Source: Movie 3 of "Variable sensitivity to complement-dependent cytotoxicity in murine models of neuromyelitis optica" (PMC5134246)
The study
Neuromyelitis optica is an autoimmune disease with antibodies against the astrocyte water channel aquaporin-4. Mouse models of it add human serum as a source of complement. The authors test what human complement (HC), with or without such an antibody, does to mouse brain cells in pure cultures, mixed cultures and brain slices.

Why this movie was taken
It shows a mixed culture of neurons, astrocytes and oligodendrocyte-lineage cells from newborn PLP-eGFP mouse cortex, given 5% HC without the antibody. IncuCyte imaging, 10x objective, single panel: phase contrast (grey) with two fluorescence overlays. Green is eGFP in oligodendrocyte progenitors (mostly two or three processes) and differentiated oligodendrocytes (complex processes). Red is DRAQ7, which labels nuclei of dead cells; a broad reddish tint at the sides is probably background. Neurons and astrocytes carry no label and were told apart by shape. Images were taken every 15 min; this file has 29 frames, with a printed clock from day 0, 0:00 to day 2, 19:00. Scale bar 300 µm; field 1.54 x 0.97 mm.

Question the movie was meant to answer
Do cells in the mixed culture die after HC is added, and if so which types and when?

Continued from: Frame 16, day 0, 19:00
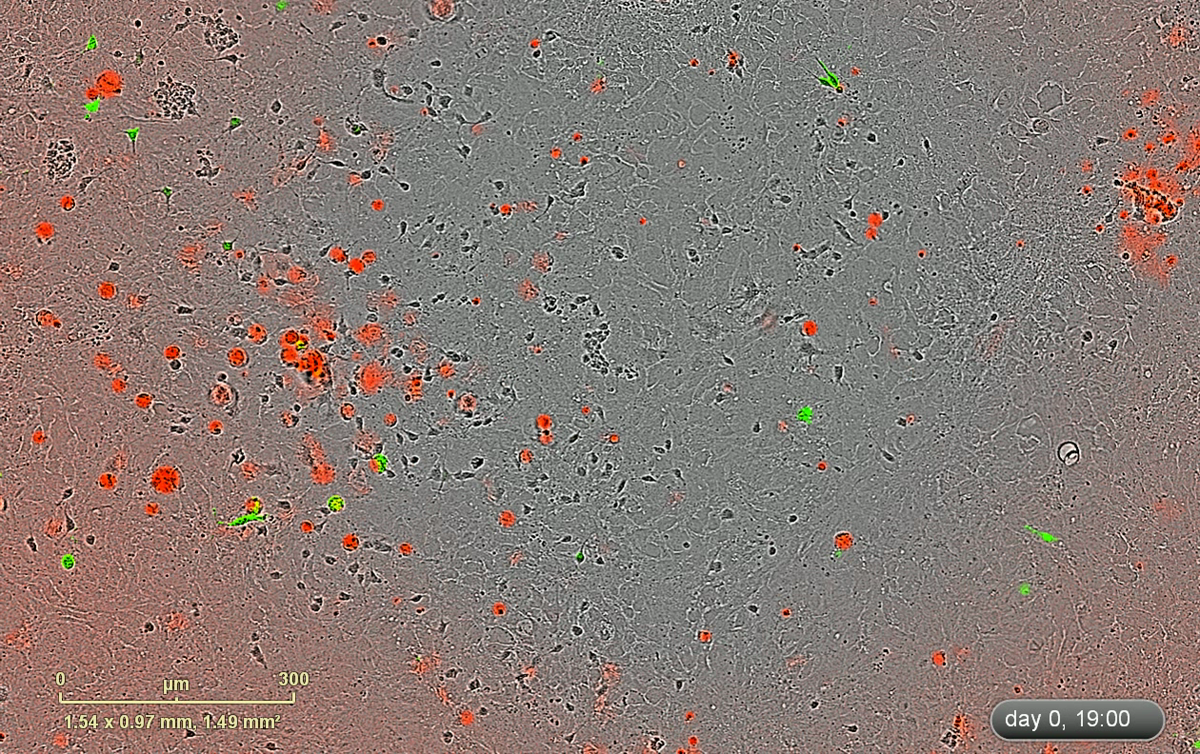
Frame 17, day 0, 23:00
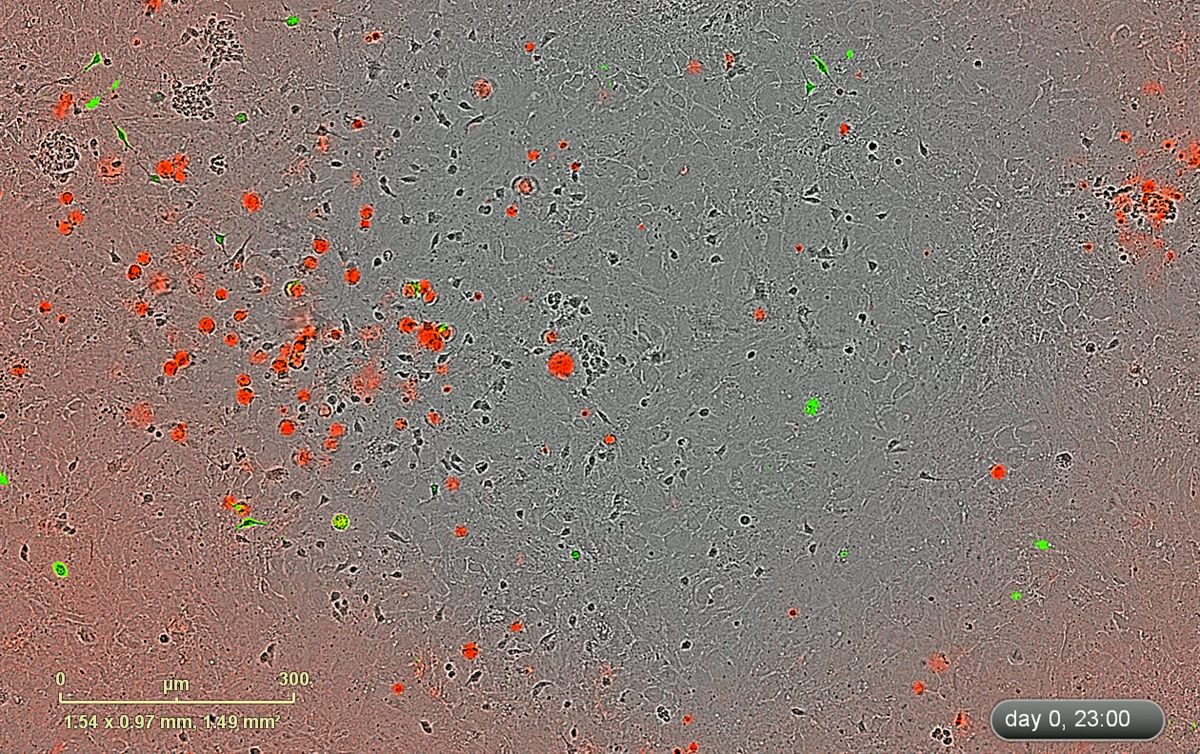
Living cells are gathering into dense clumps while dead material is cleared, with no clear new wave of membrane failure after almost a day in HC. Two DRAQ7-negative clumps of round cells at the upper left have grown from about 50–60 to 75–95 µm across in four hours. Division alone would hardly do this so quickly, so aggregation or settling of loose cells is more likely; their identity is unknown.

The DRAQ7-positive aggregate over the central neurons has separated further into compact round bodies, while the clump of dead cells at far right has lost more stained material. A large DRAQ7-positive body to the lower left has gone and a similar one now lies right of the neurons; drifting debris or corpse-laden microglia would both fit.

Many neuron-like cells keep dark bodies and processes, and the astrocyte sheet stays continuous. Oligodendrocyte-lineage cells remain plastic: upper-left cells are more elongated, the far-right one has shortened again, and the branched cell near the upper edge now appears as separate eGFP cells, through division or the parting of overlapping neighbours. The small eGFP cell right of centre still shows weak eGFP now that the DRAQ7-positive body has left, which favours covering over lysis.

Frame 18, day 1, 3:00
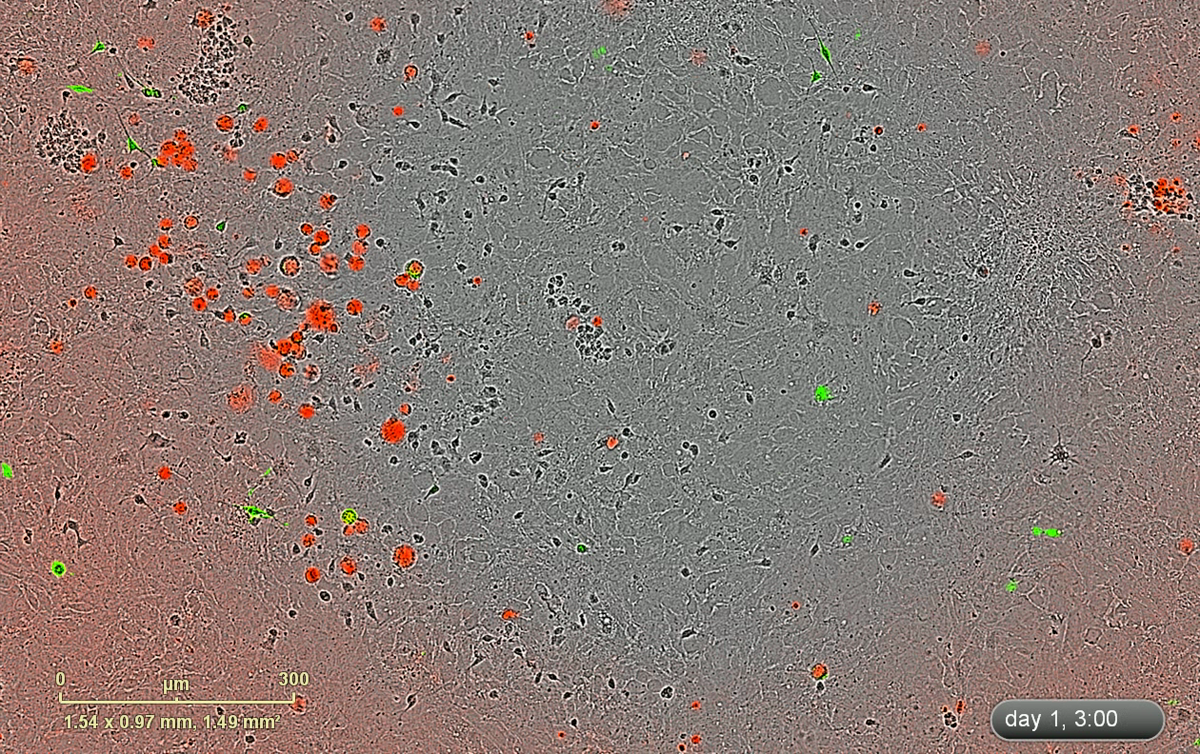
Oligodendrocyte-lineage cells that survived the first day are extending processes while still in HC, so their membranes and cytoskeleton are working well enough to support growth. To the lower left of the neurons, the slender eGFP cell has become broader and more branched, with fine processes and eGFP-bright fragments or segments nearby. An upper-left cell and the one near the upper edge now carry longer, thin processes. These shapes suit exploring progenitors; they are not enough to show differentiation. The far-right cell has lengthened again and looks two-lobed, which could be shape cycling, division or two touching cells.

DRAQ7-positive bodies have mainly redistributed: they have cleared from the right side of the central group, while others now lie above it and beside the round eGFP body below. Some newly dead cells could be hidden among them, but the overall number shows no broad new wave. Many neuron-like cells exclude DRAQ7, although some processes are hard to follow, and the astrocyte sheet remains continuous.

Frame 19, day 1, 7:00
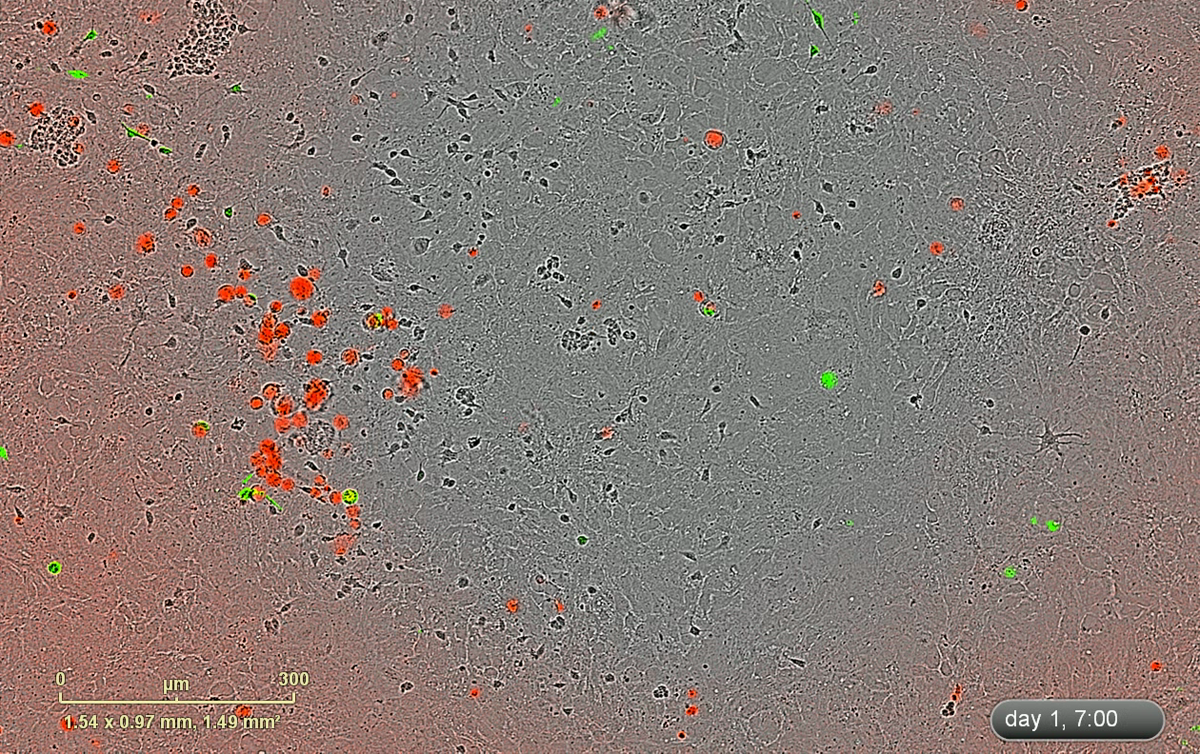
Surviving cells keep reshaping while the dead material drifts over them, and no renewed wave of membrane failure shows after 31 hours in HC. DRAQ7-positive bodies have shifted toward the lower left of the central neurons without a rise in number. The cluster beside an upper-left eGFP cell has gone, and that cell is still elongated, so the corpses had only been resting there. Others now crowd the branched lower-left eGFP cell; it keeps its eGFP, but its outline is obscured, so injury cannot be excluded.

The two-lobed far-right eGFP body now shows as two bright parts, through division, parting neighbours, or one cell whose connecting bridge has become too thin to see. The spindle-shaped cell near the upper edge keeps a process at each end, the upper one running out of the field, and its triangular neighbour also remains. A small, faint eGFP cell to the lower right has dimmed, as it has done and reversed before, so this need not be loss. An unlabelled star-shaped cell at right has spread longer processes; its type is uncertain. Many neuron-like cells still exclude DRAQ7, and the astrocyte sheet remains continuous.

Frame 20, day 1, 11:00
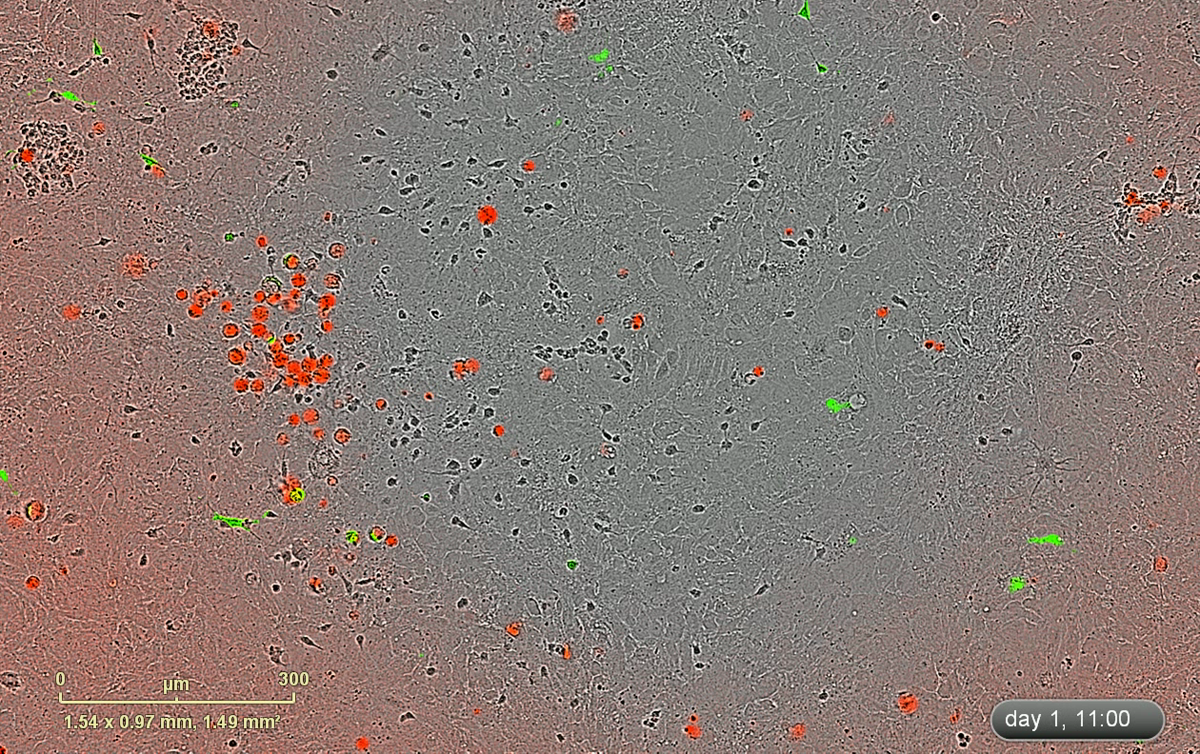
Oligodendrocyte-lineage cells still look viable and motile after 35 hours in HC. The branched lower-left cell is now clear of the DRAQ7-positive bodies that crowded it and keeps bright eGFP, an elongated body and fine processes, so those corpses had not signalled its death. The former spindle at the upper edge, now triangular, has moved roughly 40 µm, away from its eGFP neighbour, a plausible pace for a crawling progenitor. At far right, the two eGFP parts now appear as one elongated cell, so they were probably lobes of one cell joined by a thin bridge.

The round eGFP body at far lower left is missing from its old place, through lysis, detachment or drift.

DRAQ7-positive bodies have regrouped into a tighter cluster beside the central neurons without a clear rise in number, again favouring redistribution over new killing. Many neuron-like cells still exclude DRAQ7, and the astrocyte sheet remains continuous.

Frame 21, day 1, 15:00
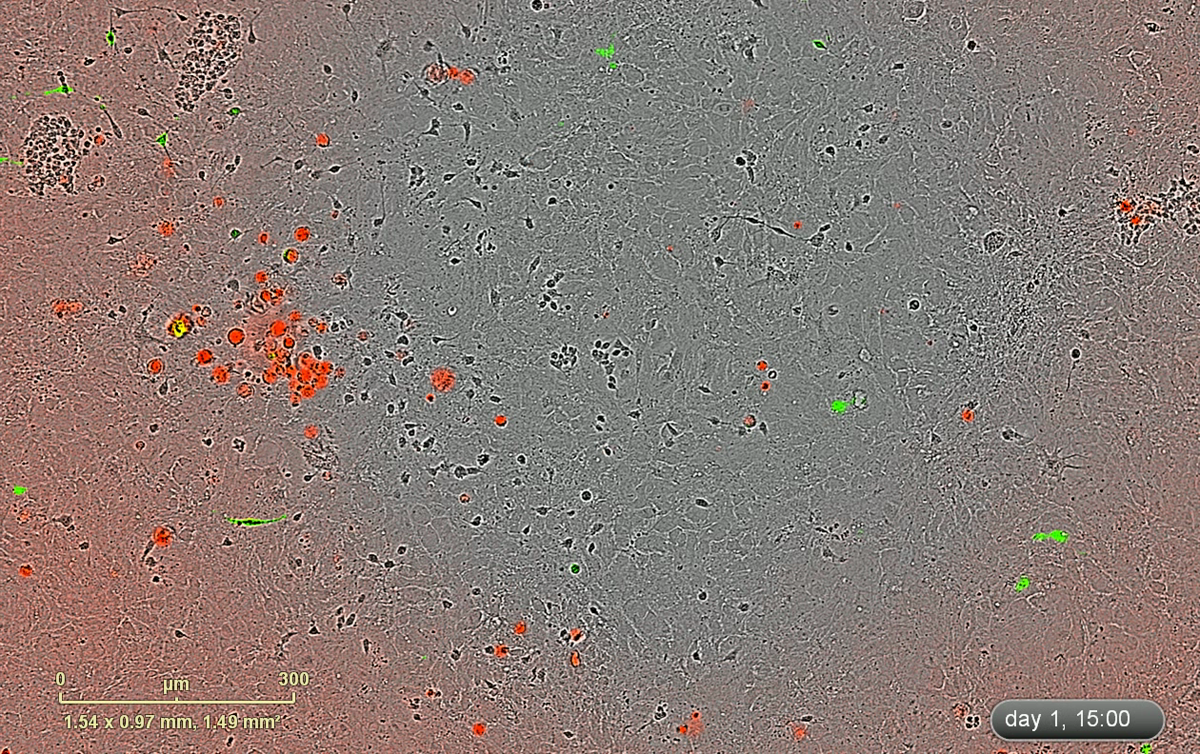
Surviving oligodendrocyte-lineage cells are still reshaping and probably crawling after 39 hours in HC, with no renewed wave of membrane failure. The lower-left eGFP cell has changed from a thick, branched body to a smooth spindle with a fine process at each end, about 75 µm long, as a progenitor does when it withdraws side branches and polarises. An upper-left cell has become compact and shifted with a trailing process, while its neighbour has sent out thin ones. The far-right cell is two-lobed again, supporting shape cycling over division. Only one of the two upper-edge eGFP cells remains, now oval; the other may have left the field or been lost.

DRAQ7-positive bodies look fewer and more tightly gathered beside the neurons. Those over the two upper-left clumps have gone, leaving round cells that still exclude the dye, so they were probably corpses resting there. Many neuron-like cells keep processes without DRAQ7, and the astrocyte sheet remains continuous.

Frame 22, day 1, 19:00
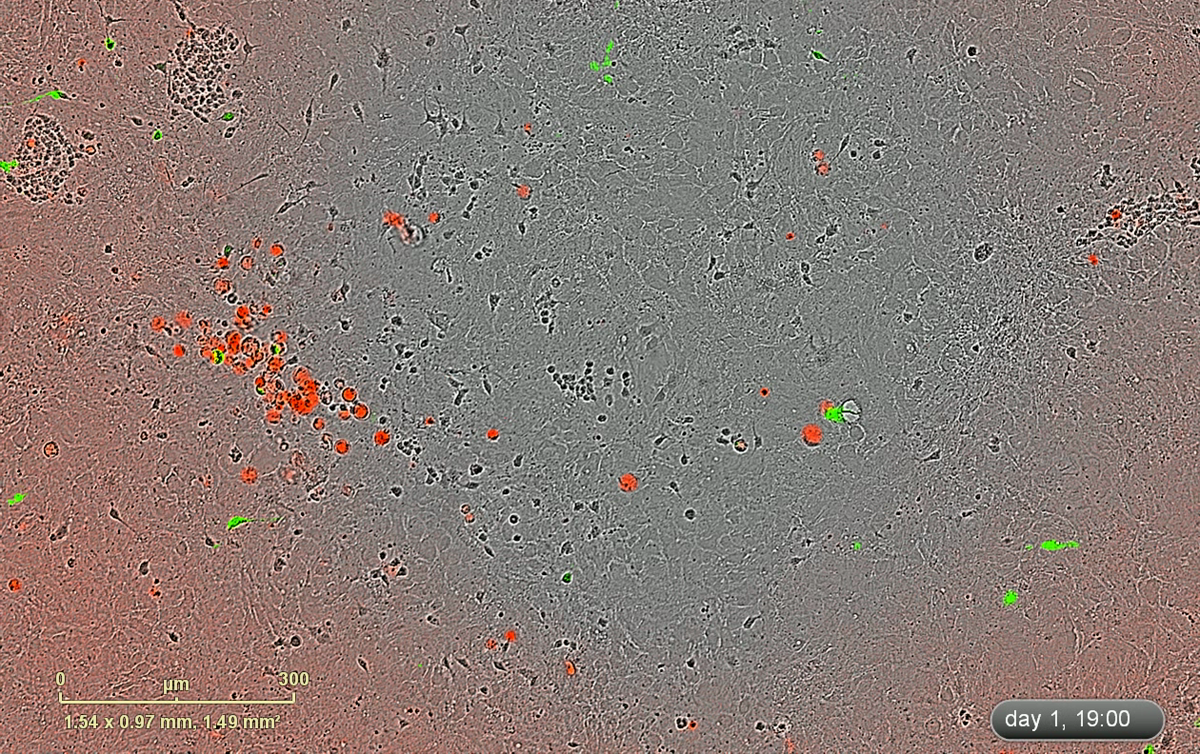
Surviving oligodendrocyte-lineage cells keep cycling through shapes after 43 hours in HC, without a clear new phase of membrane failure. The lower-left spindle has gathered most of its eGFP-filled body at one end and trails a thin process from the other, as a crawling progenitor does when its soma moves into the leading process, though retraction would look similar. The far-right cell is a single spindle again, the oval one near the upper edge is more slender, and its branched neighbour has lengthened. A triangular upper-left cell has become compact.

Outlying DRAQ7-positive bodies have disappeared from the lower left while the central group has become a looser chain of rounded bodies. Two large ones now lie in the centre and right of centre, the latter beside an eGFP cell that stays bright. Drift or carriage by phagocytes could explain this, though a few fresh deaths might be hidden in the cluster. Many neuron-like cells still exclude DRAQ7, although thin processes are hard to trace, and the astrocyte sheet remains continuous.

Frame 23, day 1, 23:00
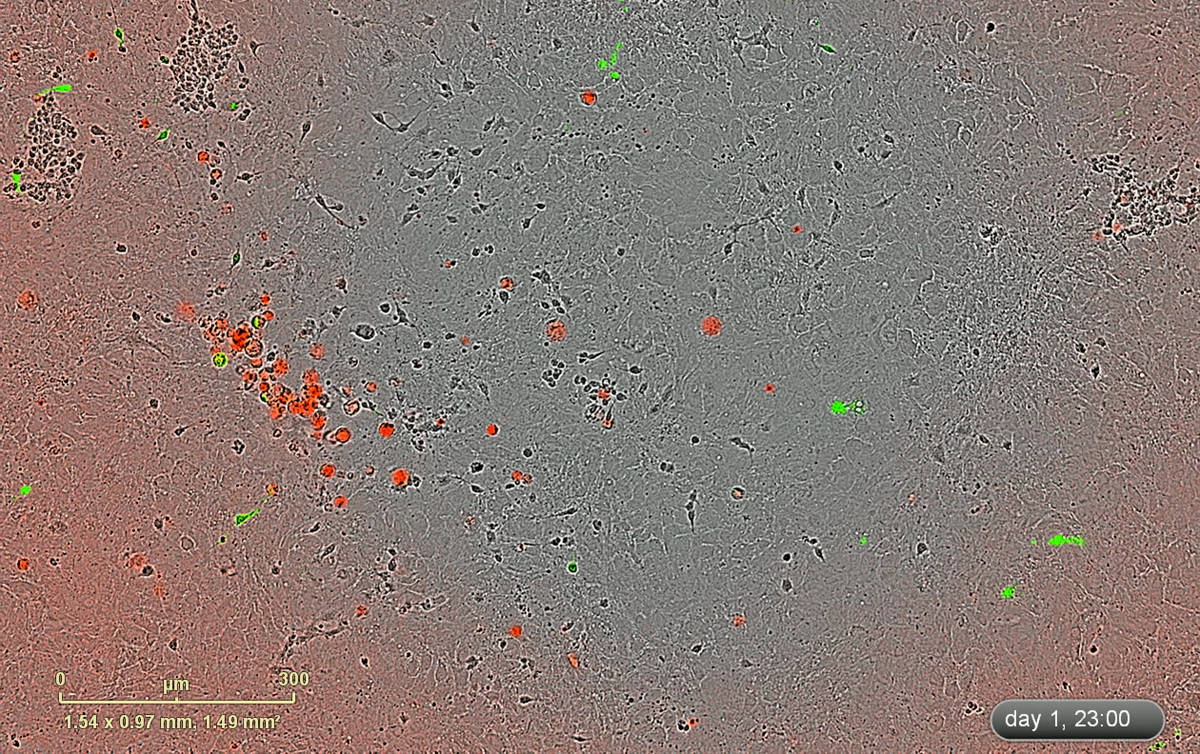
The culture stays in its late, stable state after 47 hours in HC: surviving cells reshape, dead material moves over them, and no broad new membrane failure appears. The lower-left eGFP cell has swapped its one-sided shape for a spindle with a process at each end, while its body has hardly moved. The earlier shape therefore reflected process retraction and regrowth more than sustained crawling. One process reaches a small body with DRAQ7 and eGFP signal, probably by chance contact.

The DRAQ7-positive body beside the eGFP cell right of centre has gone and that cell remains bright, so the corpse had only rested there. Large granular bodies now lie in new places, including above the centre and near the upper edge; drift or carriage by phagocytes still fits. The chain beside the neurons has lost its upper members, exposing a spindle-shaped cell with weak eGFP.

A small central clump of round cells now contains a few DRAQ7-positive spots, either isolated deaths or settled corpses. Many neuron-like cells still exclude the dye, and the astrocyte sheet remains continuous.

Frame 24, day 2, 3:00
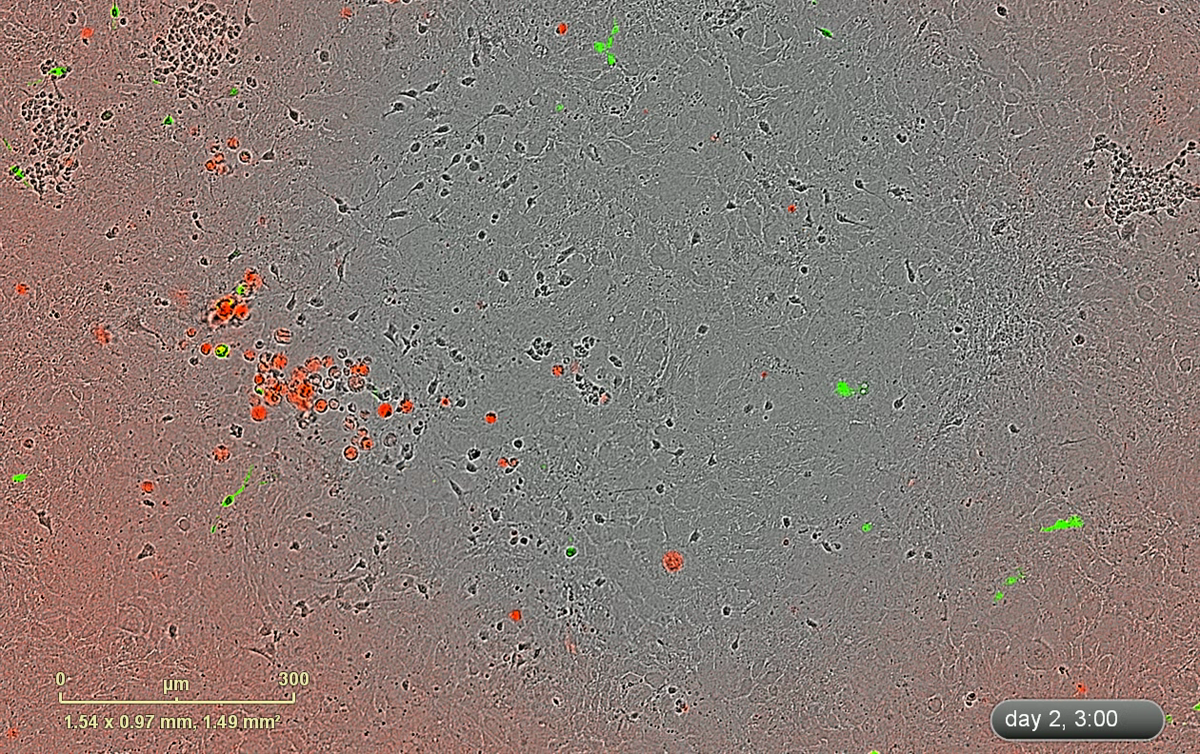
After 51 hours in HC the living cells keep remodelling and no new wave of membrane failure appears. The lower-left eGFP cell has drawn its cytoplasm into a small soma and extended a fine process of about 50 µm, with a fainter one opposite; its soma has also shifted by roughly 20 µm, so modest crawling may accompany the process cycling. At lower right, an eGFP body has become two pieces about 25 µm apart, through stretching, division or fragmentation. The upper-edge cell stays branched.

Dead material has regrouped beside the neurons into a compact pile carrying both DRAQ7 and eGFP, plus a broader group of rounded bodies. Some of these stain weakly, so a few recently detached cells could be among the corpses. Large granular bodies have again changed places. The far-right clump now has no DRAQ7. Its original cells had stained in place and the clump then shrank by more than half as they left, so what remains is a surviving remnant, perhaps joined by newcomers, not the original clump uncovered. The upper-left clumps have reached about 120 µm across. Many neuron-like cells still exclude the dye, and the astrocyte sheet remains continuous.

